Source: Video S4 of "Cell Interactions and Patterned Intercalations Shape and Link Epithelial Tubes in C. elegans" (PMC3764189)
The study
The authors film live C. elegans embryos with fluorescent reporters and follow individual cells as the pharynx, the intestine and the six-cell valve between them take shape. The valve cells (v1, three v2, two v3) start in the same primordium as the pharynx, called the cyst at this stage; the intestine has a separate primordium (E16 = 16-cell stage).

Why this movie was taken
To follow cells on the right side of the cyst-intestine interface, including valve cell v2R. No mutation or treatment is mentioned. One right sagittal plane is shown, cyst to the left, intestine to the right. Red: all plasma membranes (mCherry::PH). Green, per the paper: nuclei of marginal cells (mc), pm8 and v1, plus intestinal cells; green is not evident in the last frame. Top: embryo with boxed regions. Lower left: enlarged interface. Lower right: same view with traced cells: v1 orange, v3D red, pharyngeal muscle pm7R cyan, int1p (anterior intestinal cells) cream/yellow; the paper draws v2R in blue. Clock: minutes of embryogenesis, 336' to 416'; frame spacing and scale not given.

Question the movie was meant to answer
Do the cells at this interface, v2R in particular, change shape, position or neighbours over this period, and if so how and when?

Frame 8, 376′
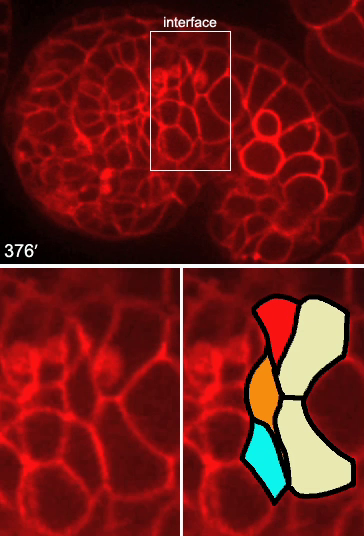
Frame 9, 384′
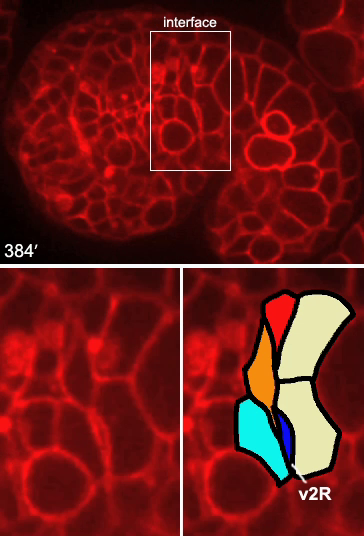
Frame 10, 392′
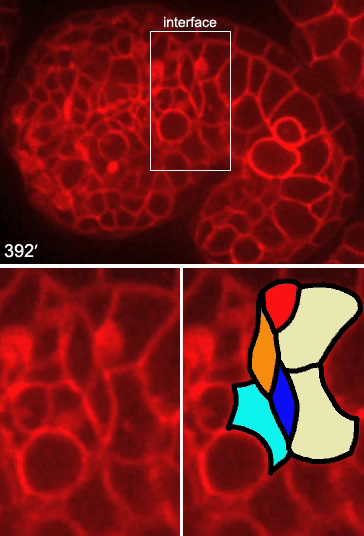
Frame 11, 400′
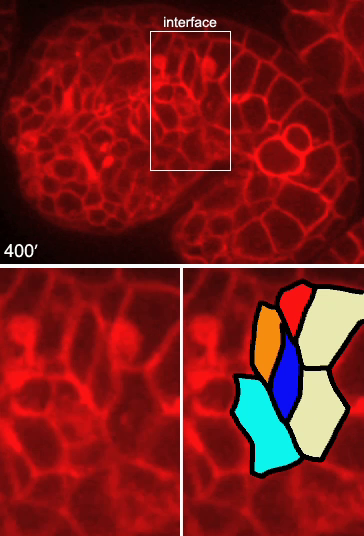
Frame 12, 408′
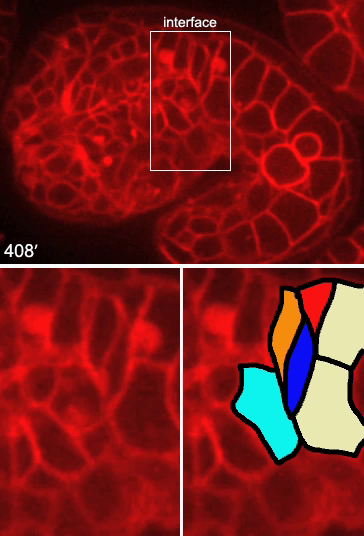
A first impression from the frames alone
V1 slides dorsally past v3D before v2R climbs, so v2R may follow a path v1 opens. Seen: v1 lies ventral to v3D at 368', overlaps v3D's tip at 376', stretches up its anterior side at 384' and is level with v3D's top by 408'. v2R is only a sliver against ventral int1 at 384' and gains the space next to int1 at 392'-400', just as v1 loses int1. Inference: v2R need not be the only mover. v1 may pull away dorsally and anteriorly, letting v2R fill the space, or v1 and v2R may shear together past v3D. The v1-v3D overlap shrinks at 392', so the motion is not smooth. One section and 8-minute steps cannot separate leading from following.

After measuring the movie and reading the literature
Valve cell v1 flanks v3D before v2R climbs
In one filmed worm embryo a valve cell, v1, comes to lie beside its neighbour v3D before a second valve cell, v2R, climbs between them, an order the source paper already draws, and nothing here shows that v1 opens the way for v2R.

The valve of the worm gut forms when cells change neighbours at the back of the pharyngeal cyst. The first reader saw v1 climb past v3D before v2R climbs, and suggested that v1 opens the path. Tests of that cause (v1 ablation, fast volumes) could not be run, so the mechanism stays untested.

The order is real in this one embryo. In the authors' tracing v1 lies below v3D at 368' (gap 35 px), just overlaps it at 376' and overlaps it by 39 px at 408'. v2R appears at 384' as a sliver on ventral int1. By 400' it has replaced v1 along the intestine: v1-int1 contact goes from 28 rows to 0 and v1-v2R contact from 0 to 41. Raw membranes agree with the later frames.

How far v1 moves depends on the landmark. Between 368' and 384' its body rises 34 px against v3D's top and 26 px against dorsal int1's top, which favours the reader. It rises only 3.5 px against the boundary between the int1 cells and 1 px against ventral int1's lower edge, where v2R starts. The whole interface also drifts dorsally, v3D's tip moves down by 12 to 30 px as the overlap forms, and an untraced cell between v1 and v3D disappears from view as v1's outline lengthens. v2R's own tip advances 32-48 px at 384-392' in every frame of reference, against 1-17 px for v1's body.

The paper gives both steps. Its models place v1 beside v3D at 355' and 370' while v2R is still ventral. v1 and pm8 processes stay on v3D's face at least 45 minutes; v1 then extends ventrally, passing v2R, whose lamellipodium spreads between int1 and v1 (n = 9 embryos). Figure S3C shows the same order in another sequence.

The strongest evidence against a path opened by v1 is one egl-43 sequence: no v3D is visible, v1 is drawn still lying along dorsal int1, and v2R enters between them. It is one mutant sequence with other valve defects, so it argues against the need for v1 to slide past v3D but does not settle the wild-type cause. Against my reading, v1-int1 contact falls from 50 to 28 rows before v2R touches v1.

I conclude (about 75%) that v1 spreads onto v3D and v2R then inserts itself between v1 and int1. A late rise of v1's body, 23-39 px at 392-416' in all six frames, might be v2R carrying it, but a shifting section would look the same and Figure S3C shows no comparable rise. Interest is low: the order is published and the proposed cause is not supported.

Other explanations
1. v1 pulls away first and lets v2R in (the reader's idea), about 10%. For: the early rise of v1 against v3D and dorsal int1, and the early fall in v1-int1 contact. Against: v1 hardly moves against the ventral int1 landmarks where v2R starts (1-3.5 px); v1 remains on int1 at 384'; v2R entry in the single egl-43 sequence with v1 still on int1, though that is a mutant with other valve defects.
2. v2R carries v1's body dorsally, or both shear together, about 15%. For: v1's centroid rises 23-39 px over 392-416' in all 6 frames of reference while v2R climbs. Against: v1's process is reported to extend ventrally then; Fig S3C shows no comparable late rise; the plane may shift.
3. Whole-tissue shift or focus change. It explains 4 to 37 of the 38 px of v1's rise at 368-384', depending on the landmark, but not the neighbour change.
4. Tracing error (the spindle cell) affects the early tip advance, not the later order.
Rivals 3 and 4 modify the size of the movement and are not given separate probabilities.

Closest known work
PMC3764189 (the source; opened): same cells and same order. What is left unreported is only the late rise of v1's body (392-416') in one embryo. No other paper was opened. Seen as search abstracts only: PMC5127194 (CDC-42 in intercalation of the C. elegans dorsal epidermis) and PMC8180261 (slow intercalation in the fly retina), sharing only the general theme. Six searches showed no other paper on v1/v2R order.

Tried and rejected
An earlier version of this report used only the int1-boundary frame and said that v1's body hardly moves before v2R; five other frames show that this depends on the landmark, so it was withdrawn as a general claim. The same check removed the claim that the 376' overlap is mostly due to v3D. Membrane width along pm7/int1 as a test for hidden early v2R: 8-9 px at 344-376', 12 at 384', 15.5 at 392', so it detects v2R only once it is traced; peak brightness at 376' (129) is not clearly above 360' (123). The row count for v1's ventral process failed because black outlines cover it; a thin traced tail is visible by eye at 376-384'. Videos S1-S3 opened, not informative on this question.

